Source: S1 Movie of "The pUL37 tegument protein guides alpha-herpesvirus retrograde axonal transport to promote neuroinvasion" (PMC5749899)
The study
The authors change five amino acids to alanine in a conserved surface region (R2) of pUL37, an inner protein that stays on the viral capsid after entry, in pseudorabies virus (PRV) and herpes simplex virus type 1. They compare mutant and wild-type viruses in cultured cells, sensory neurons and rodents.

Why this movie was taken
To look at individual capsids in axons early in infection. Dorsal root ganglion sensory neurons from chick embryos were infected with wild-type PRV (top panel) or R2-mutant PRV (bottom panel), each at 3.5 x 10^7 PFU/ml, and imaged live between 3 and 4 h after infection. Both viruses carry mCherry fused to the capsid protein pUL25, shown in greyscale, so bright spots report capsids. The arrow below the panels marks the retrograde direction (towards the neuron cell body), left to right. The methods give wide-field imaging at 10 frames per second for 100 or 500 frames; which applies here, and the playback speed, are not stated. No clock or scale bar.

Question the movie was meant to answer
How do capsids of each virus move along axons, in which direction, and how far?

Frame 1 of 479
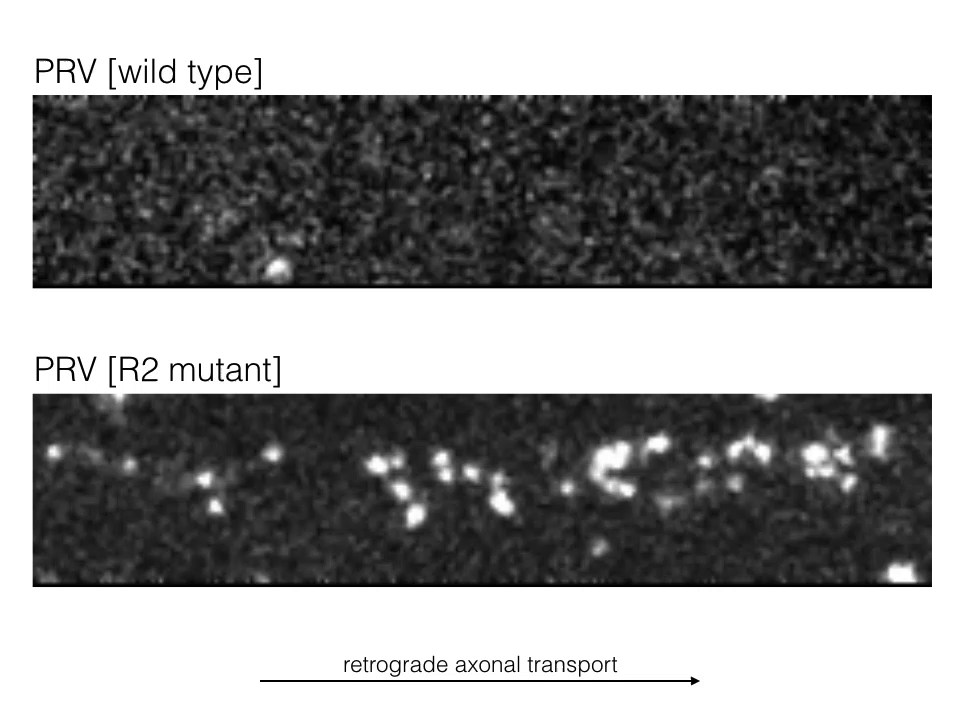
A sensory axon carries incoming herpesvirus capsids along microtubules whose plus ends point away from the cell body. In other work, after the viral envelope fuses with the axon membrane, the capsid keeps its inner tegument proteins, pUL36 and pUL37. pUL36 engages dynein/dynactin, which drives long runs toward the soma and eventually delivers the genome to the nucleus. Kinesin can also act on these capsids, so net retrograde progress requires motor activity to be biased or regulated. The experiment asks whether the R2 surface of pUL37 contributes to that control.

At this moment the wild-type axon segment holds almost no capsids: one clear pUL25-mCherry spot lies at the edge of the field, and the axon itself is unlabelled. The R2-mutant segment carries dozens of capsid spots, single and clustered, strung in an irregular band that probably follows one axon or a small bundle. Mutant particles therefore reach these neurons, and their crowding could mean that they clear slowly toward the soma while wild-type capsids have largely passed through. One still cannot establish that. More particles per infectious unit in the mutant stock, or virions still outside the axon, would look similar, since pUL25 marks capsids whether or not they have entered. Direction and distance of movement remain to be seen.

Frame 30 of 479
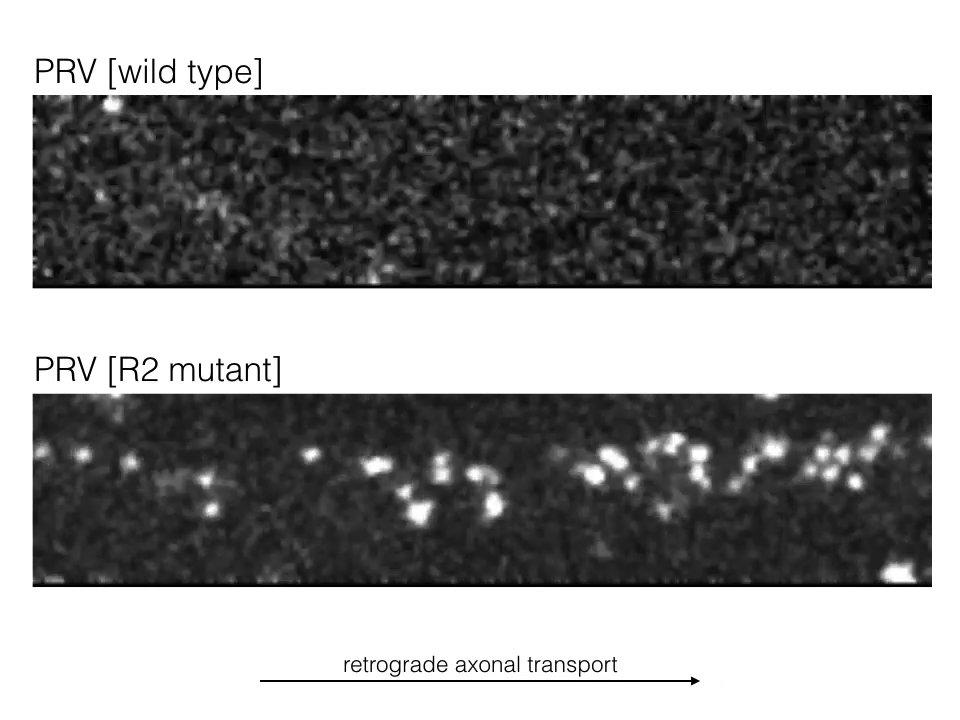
The mutant capsids shift over short distances in both directions without collectively advancing toward the soma. One isolated capsid creeps retrogradely, mostly late in the interval, while two near the distal end slip slightly the other way. The dense cluster loosens into separate particles, yet many neighbours hold their places. Rearrangement along the axon suggests that some of these particles are inside and able to engage motors, weakening the idea that the whole band is virions stuck outside. Brief opposing dynein and kinesin activity could produce this, although crowding, tethering or passive jiggling remain possible for the smallest shifts.

The wild-type capsid advances steadily toward the soma by about a tenth of the segment, fading at the end, probably as it leaves the field or focus. Another particle enters at the opposite margin; its path is too intermittent to assign a direction. One slow wild-type run shows retrograde progress but does not yet establish a difference between the viruses.

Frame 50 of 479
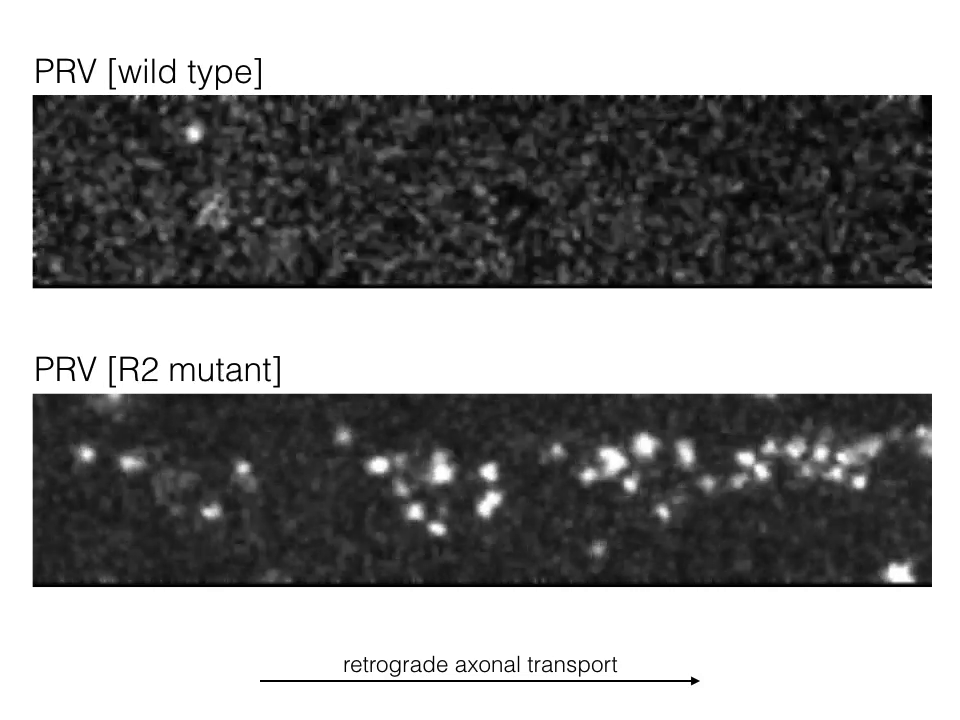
The second wild-type capsid, whose direction was unclear before, is now plainly travelling toward the soma. It gains about a tenth of the segment with no visible reversal, as expected if dynein keeps the upper hand, while the first capsid vanishes at the margin, leaving the field or focus.

Mutant capsids make directed movements both ways. Nearer the soma, one crosses an open gap retrogradely by about a sixteenth of the segment, two-thirds of the wild-type distance, and the isolated capsid advances by less, then stalls. In the opposite direction, a faint capsid runs about a fourteenth of the segment away from the soma within some six frames and joins the central group. One of the most distal capsids creeps forward and slips back. Close neighbours stay put, so stage or axon drift cannot explain these movements.

At least some mutant capsids therefore probably engage both dynein and kinesin. The emerging defect looks more like poorly sustained direction than failed motor recruitment, perhaps because kinesin opposes dynein unchecked. Crowding and tethering remain alternatives, and two wild-type capsids are thin evidence.

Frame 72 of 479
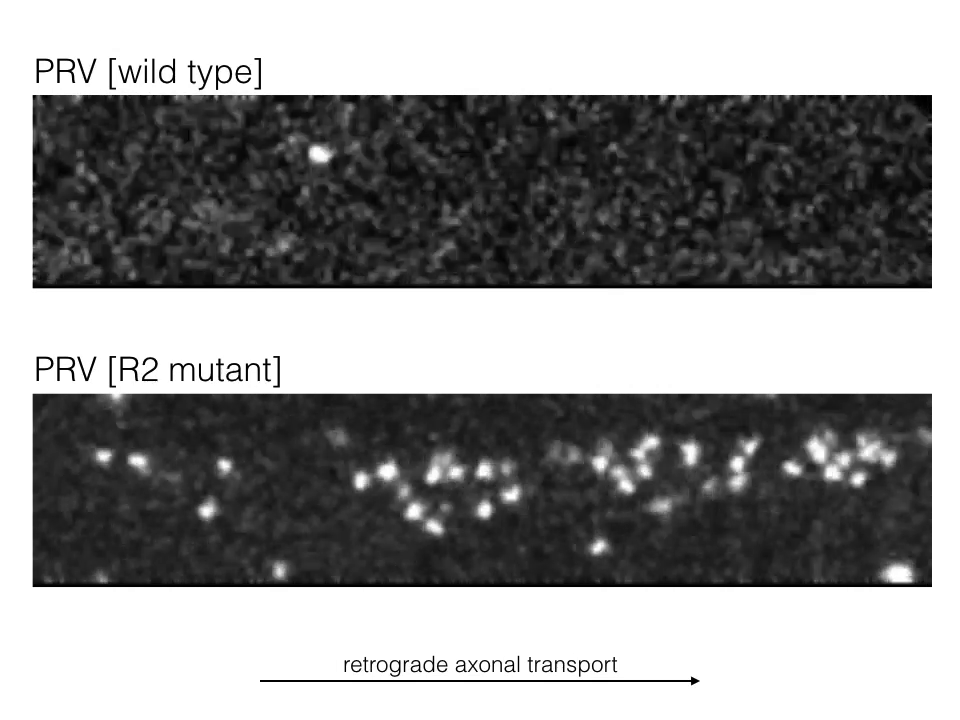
The wild-type capsid stays committed to retrograde transport, gaining about a seventh of the segment with no visible reversal or long pause. Axonal microtubules share one polarity, so this persistence implies that dynein remains engaged or re-engages before opposing motors take over. Another wild-type spot appears for about three frames at the distal margin, shifting away from the soma; it is too brief to classify, but kinesin-driven wild-type movement cannot be excluded.

Mutant capsids alternate rests with hops in either direction. The most distal capsid waits, jumps toward the soma by roughly a fiftieth of the segment, then waits again. A larger movement goes the other way: a capsid leaves the group beyond the centre and runs about a fourteenth of the segment away from the soma toward the central group. A capsid also separates from the central cluster on its distal side, while the one that crossed the gap nearest the soma keeps advancing by about a twentieth. The isolated capsid remains stalled. Such independent, opposing steps argue against stage drift and fit motors that bind but cannot sustain a bias. Tethers or dynein detachment could explain the rests, but less easily the reversals.

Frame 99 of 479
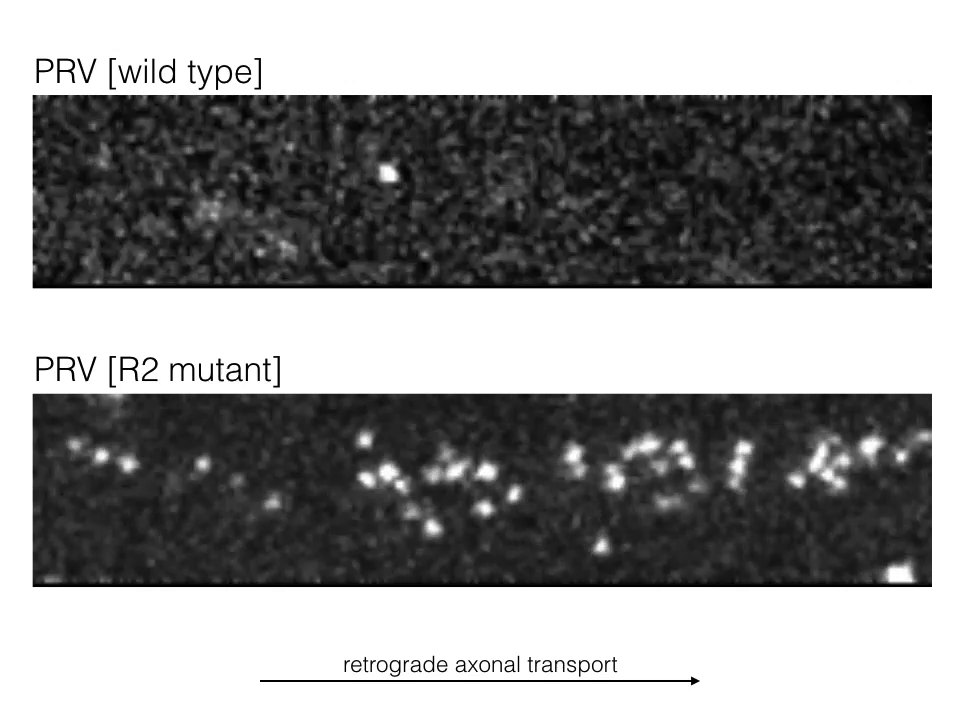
The wild-type capsid keeps its retrograde bias but now pauses. It slows, sits nearly still mid-interval, slips back by about a hundredth of the segment, then resumes toward the soma, gaining about a thirteenth overall. Dynein could have detached and rebound, or met an obstacle or opposing kinesin; what is preserved is the direction of restart.

One mutant capsid among the distal particles runs toward the soma over about the same distance, so the mutation does not abolish dynein-like transport. Another capsid comes in from the soma side and runs steadily away from the soma by about a twelfth of the segment, stopping in the group nearest the soma. A distal capsid slips the same way by about a fortieth and then holds, while the isolated capsid creeps somaward only slightly and much of the central crowd stays put. Faint particles at the distal edges of two groups sharpen, probably by moving into focus.

Mutant capsids thus make runs of similar length in both directions, so R2 probably makes retrograde bias more reliable rather than enabling movement itself. With one bright wild-type capsid in view, though, normal capsid-to-capsid variation remains a serious alternative.

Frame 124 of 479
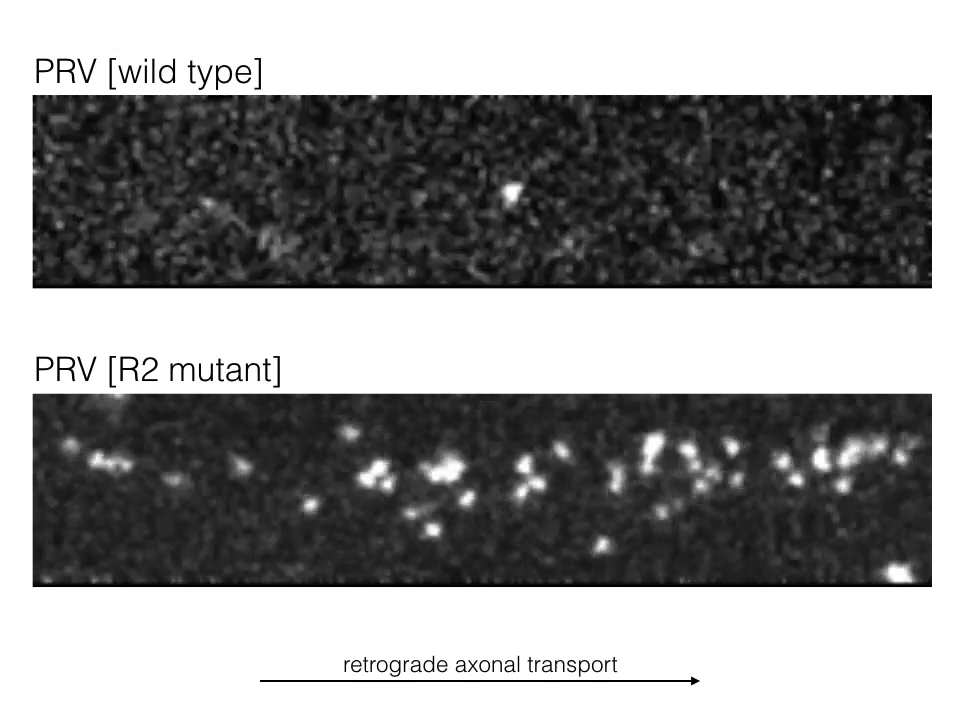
The wild-type capsid is in a sustained dynein-like run again, covering about a seventh of the segment toward the soma without pause or reversal. Its pause was therefore transient, and the capsid kept or regained productive motors.

A mutant capsid makes a run of similar length in the wrong direction: it leaves the group beyond the centre and apparently travels about an eighth of the segment away from the soma, passing another capsid on its way into the central group. Steady movement over that distance suggests productive kinesin rather than recoil or jiggling. Nearby, smaller movements offset one another: one capsid runs retrogradely by about a twenty-fifth while a neighbour slips a similar distance away from the soma, so both end in a new small cluster. A distal capsid advances toward the soma, then stalls.

Transport in both directions can thus regroup capsids without clearing them, probably because dynein and kinesin activity is poorly coordinated. Where neighbours meet, identities are uncertain, and the wild-type comparison still rests on one visible capsid.

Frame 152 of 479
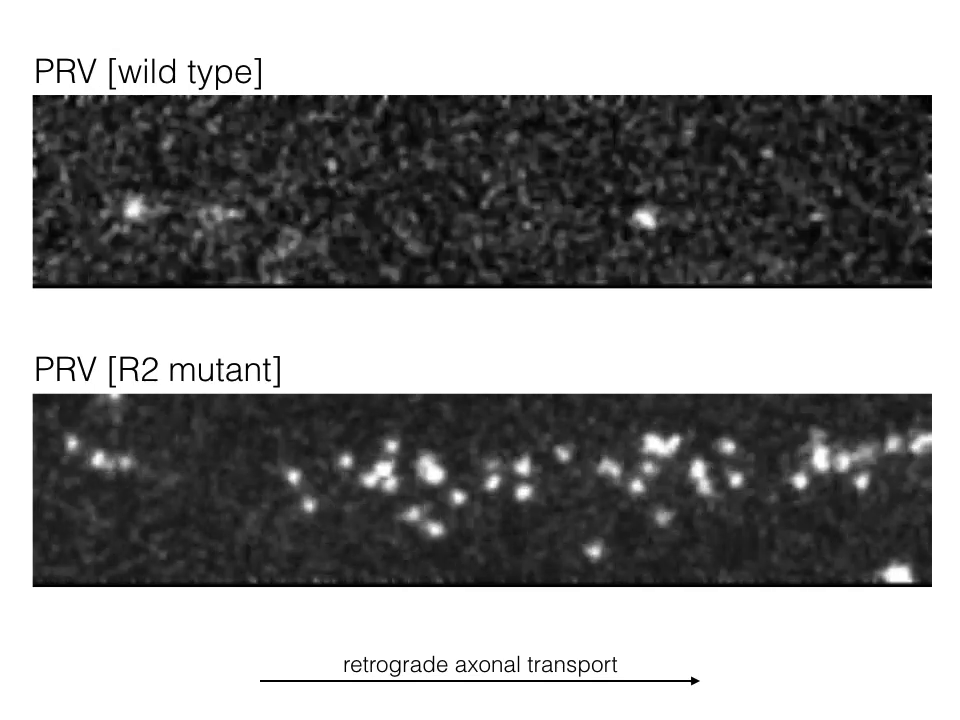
Wild-type capsids are still arriving, so the sparse axon now looks more like one that clears capsids promptly than one whose traffic has ended. A third capsid enters from the distal margin and covers about a ninth of the segment, while the capsid ahead gains about a seventh, slowing briefly but not reversing. This agreement strengthens the case for dependable dynein bias, although a lower dose could also explain the sparseness.

In the mutant axon, the capsid that had been running away from the soma apparently keeps going right through the central group, by about another seventh of the segment, and stops at the group's distal edge. Its whole run is about a quarter of the segment, as long as wild-type runs but in the direction kinesin would drive. At the same time an isolated distal capsid runs about a fourteenth toward the soma, then begins to slip back, and another leaves the central cluster and stops beside the next group somaward. Dynein is therefore probably available to mutant capsids but not reliably kept in control, although capsid identities are uncertain within the crowd.

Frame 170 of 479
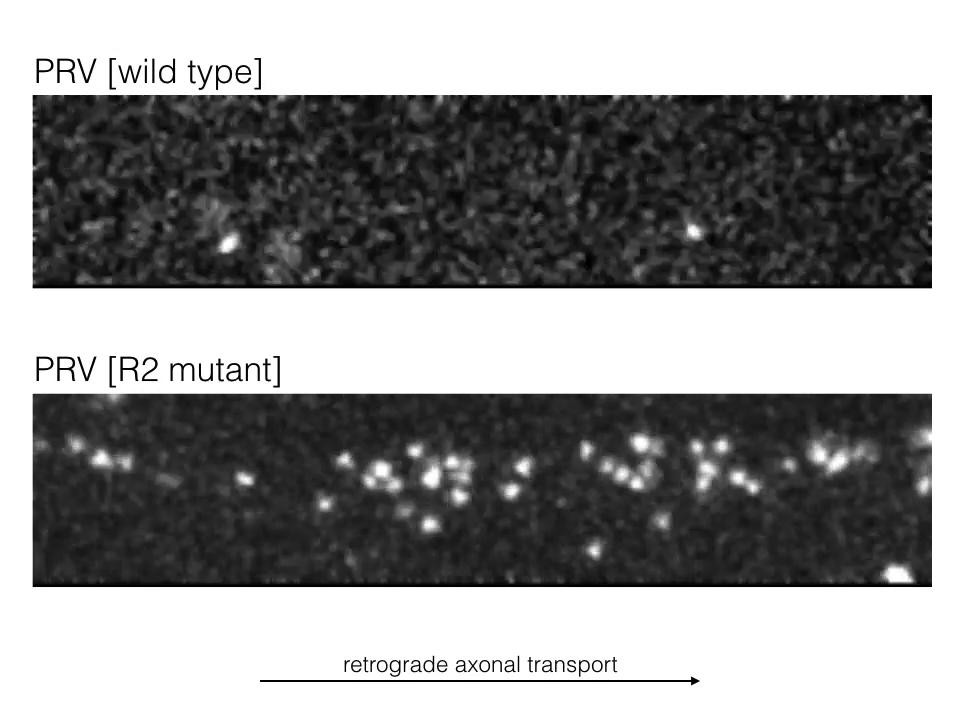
Both wild-type capsids keep their retrograde bias, but they are regulated independently. The trailing one starts slowly and then gains about a ninth of the segment, while the leader covers about an eighteenth and stalls. Neither clearly reverses, so pausing is part of normal transport; what differs so far is what follows a pause.

Mutant capsids make directed runs both ways. At the distal edge of the central group, one travels steadily away from the soma for about a thirteenth of the segment, then turns and recovers nearly a third of that distance, while its neighbour edges somaward. Nearer the soma, one capsid runs retrogradely by about a fifteenth as another goes the opposite way by a nineteenth and joins its distal neighbour.

Movements this steady away from the soma suggest kinesin pulling productively rather than passive slipping. The R2 mutation probably leaves both motors usable but poorly biased, although motor binding is not visible here and few wild-type capsids have been seen.

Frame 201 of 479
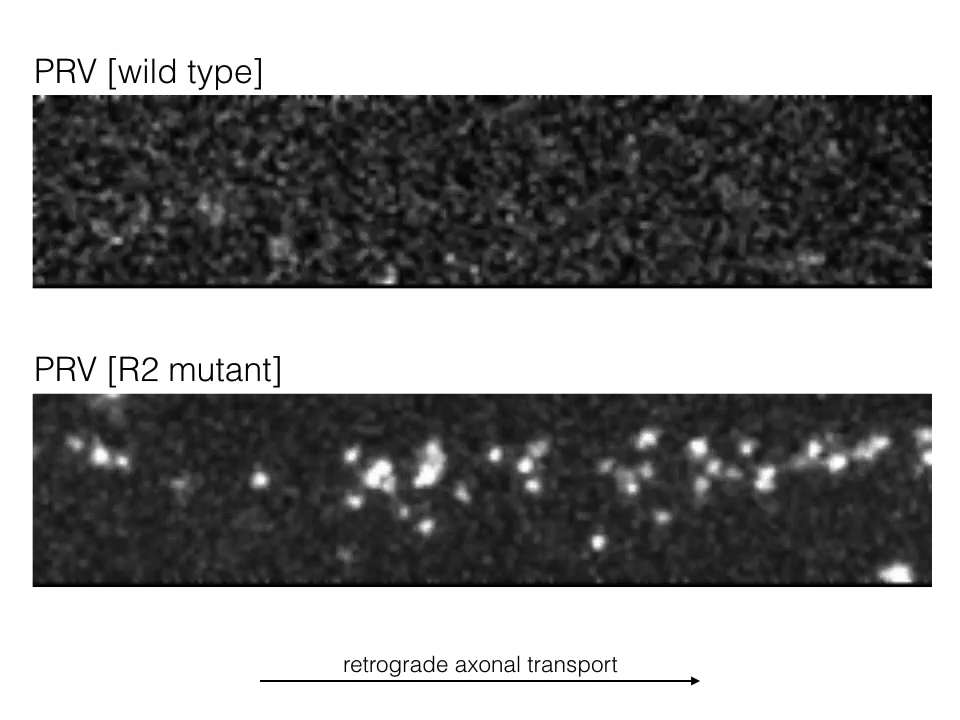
Wild-type capsids again come out of a pause toward the soma. The leader creeps forward, sits nearly still for about a third of the interval, then gains roughly a ninth of the segment while dimming, probably as it leaves focus. The trailing capsid advances by about a twelfth without reversing, to the side margin of the imaged strip. There two spots appear, so its identity is no longer secure, but one of them runs on somaward along the margin for about another twelfth. Restarting retrogradely supports the idea that dynein is favoured when motors re-engage.

Mutant capsids keep redistributing instead. One joins the central group after a retrograde run of about a thirtieth. Another leaves that group somaward as a capsid from the next group apparently travels the opposite way, so both approach the same pair. Within this pair, one capsid creeps past its stationary partner and stops. The isolated capsid rocks back and forth with little gain.

Such selective movement argues against a blocked axon and fits poorly biased motors, though local tethering could still shorten runs.

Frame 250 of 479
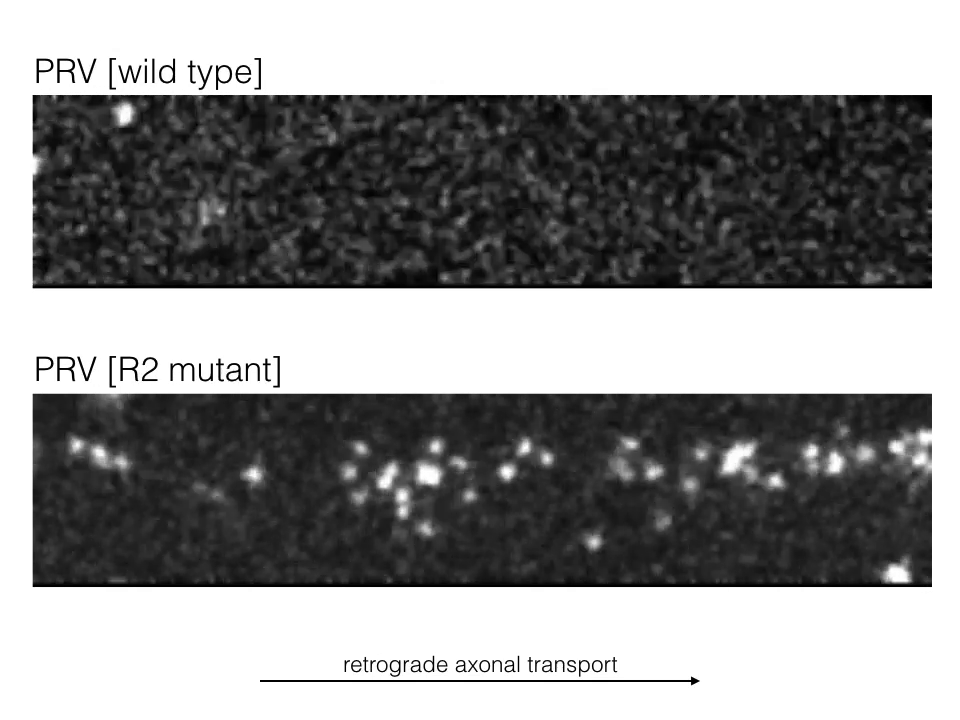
Wild-type traffic thins to one dim capsid and then resumes, which fits capsids arriving one by one and being cleared. The former leader, now barely above background, gains about a twentieth of the segment, stalls, slips back by about an eightieth, then starts somaward again; even a long stall ends in the dynein direction. The trailing capsid disappears at the side margin. Late in the interval a new one enters from the opposite margin and gains about a twentieth toward the soma, while another appears at the distal edge, its direction still unknown. Two faint wild-type particles hold station throughout, so not every particle is in transport; they may be out of focus, outside the axon or tethered.

Mutant capsids stay busy without leaving. In the small group proximal to the central cluster, one creeps somaward by about a thirtieth of the segment and passes a neighbour drifting slightly backward; a third advances a similar distance, then slips partly back. A fourth apparently leaves away from the soma for about a thirteenth. Closer to the soma, several converge into a new bright cluster, while the isolated capsid remains parked.

Clustering therefore probably reflects repeated encounters between poorly biased capsids, although shared obstacles could also gather them.

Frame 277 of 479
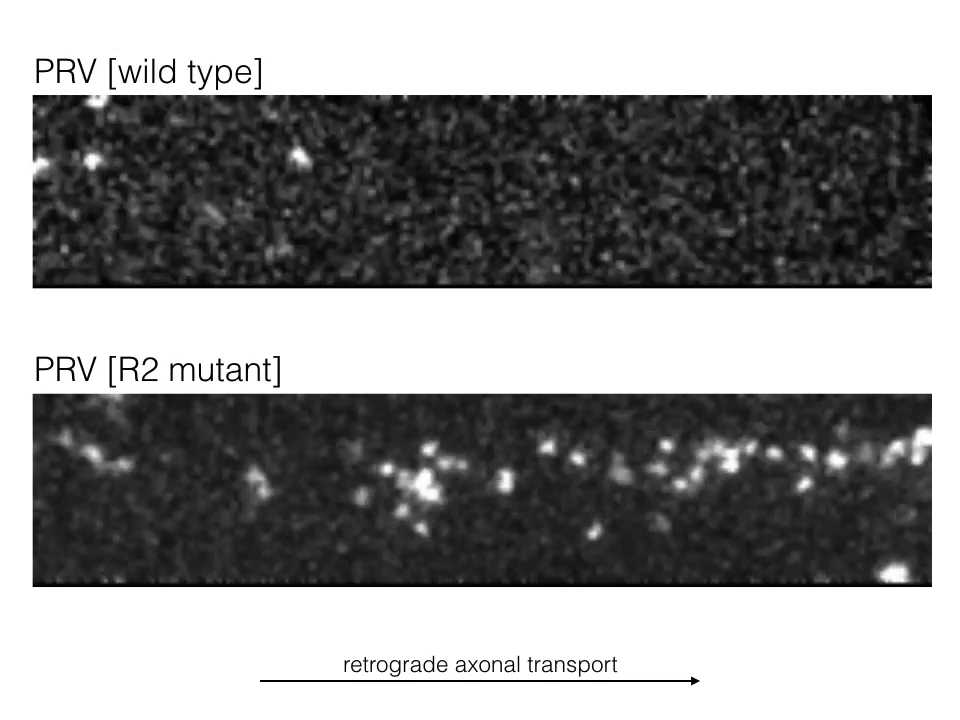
Wild-type capsids keep entering and heading for the soma, which strengthens the view that this axon is sparse because traffic passes through it. The leader gains about a fifth of the segment without pausing or reversing, the longest advance yet over one of these intervals. The capsid last seen at the distal edge, direction unknown, is also retrograde and gains about a fifteenth. A third hovers at that edge, perhaps stepping slightly back, so wild-type capsids need not be perfectly unidirectional. The faint particles still do not advance.

Mutant capsids mostly exchange neighbours, and several hops this time are somaward. A faint distal capsid covers about an eighteenth to reach the parked isolated capsid and stops there. Another leaves the central group and stops beside a capsid ahead. Nearer the soma, the bright cluster loosens into a chain while a capsid beside it advances about a thirtieth, then holds. Clusters are therefore reversible encounters rather than fixed aggregates. Stops beside other capsids could reflect shared obstacles, whereas such short retrograde runs still fit dynein that engages but is poorly sustained.

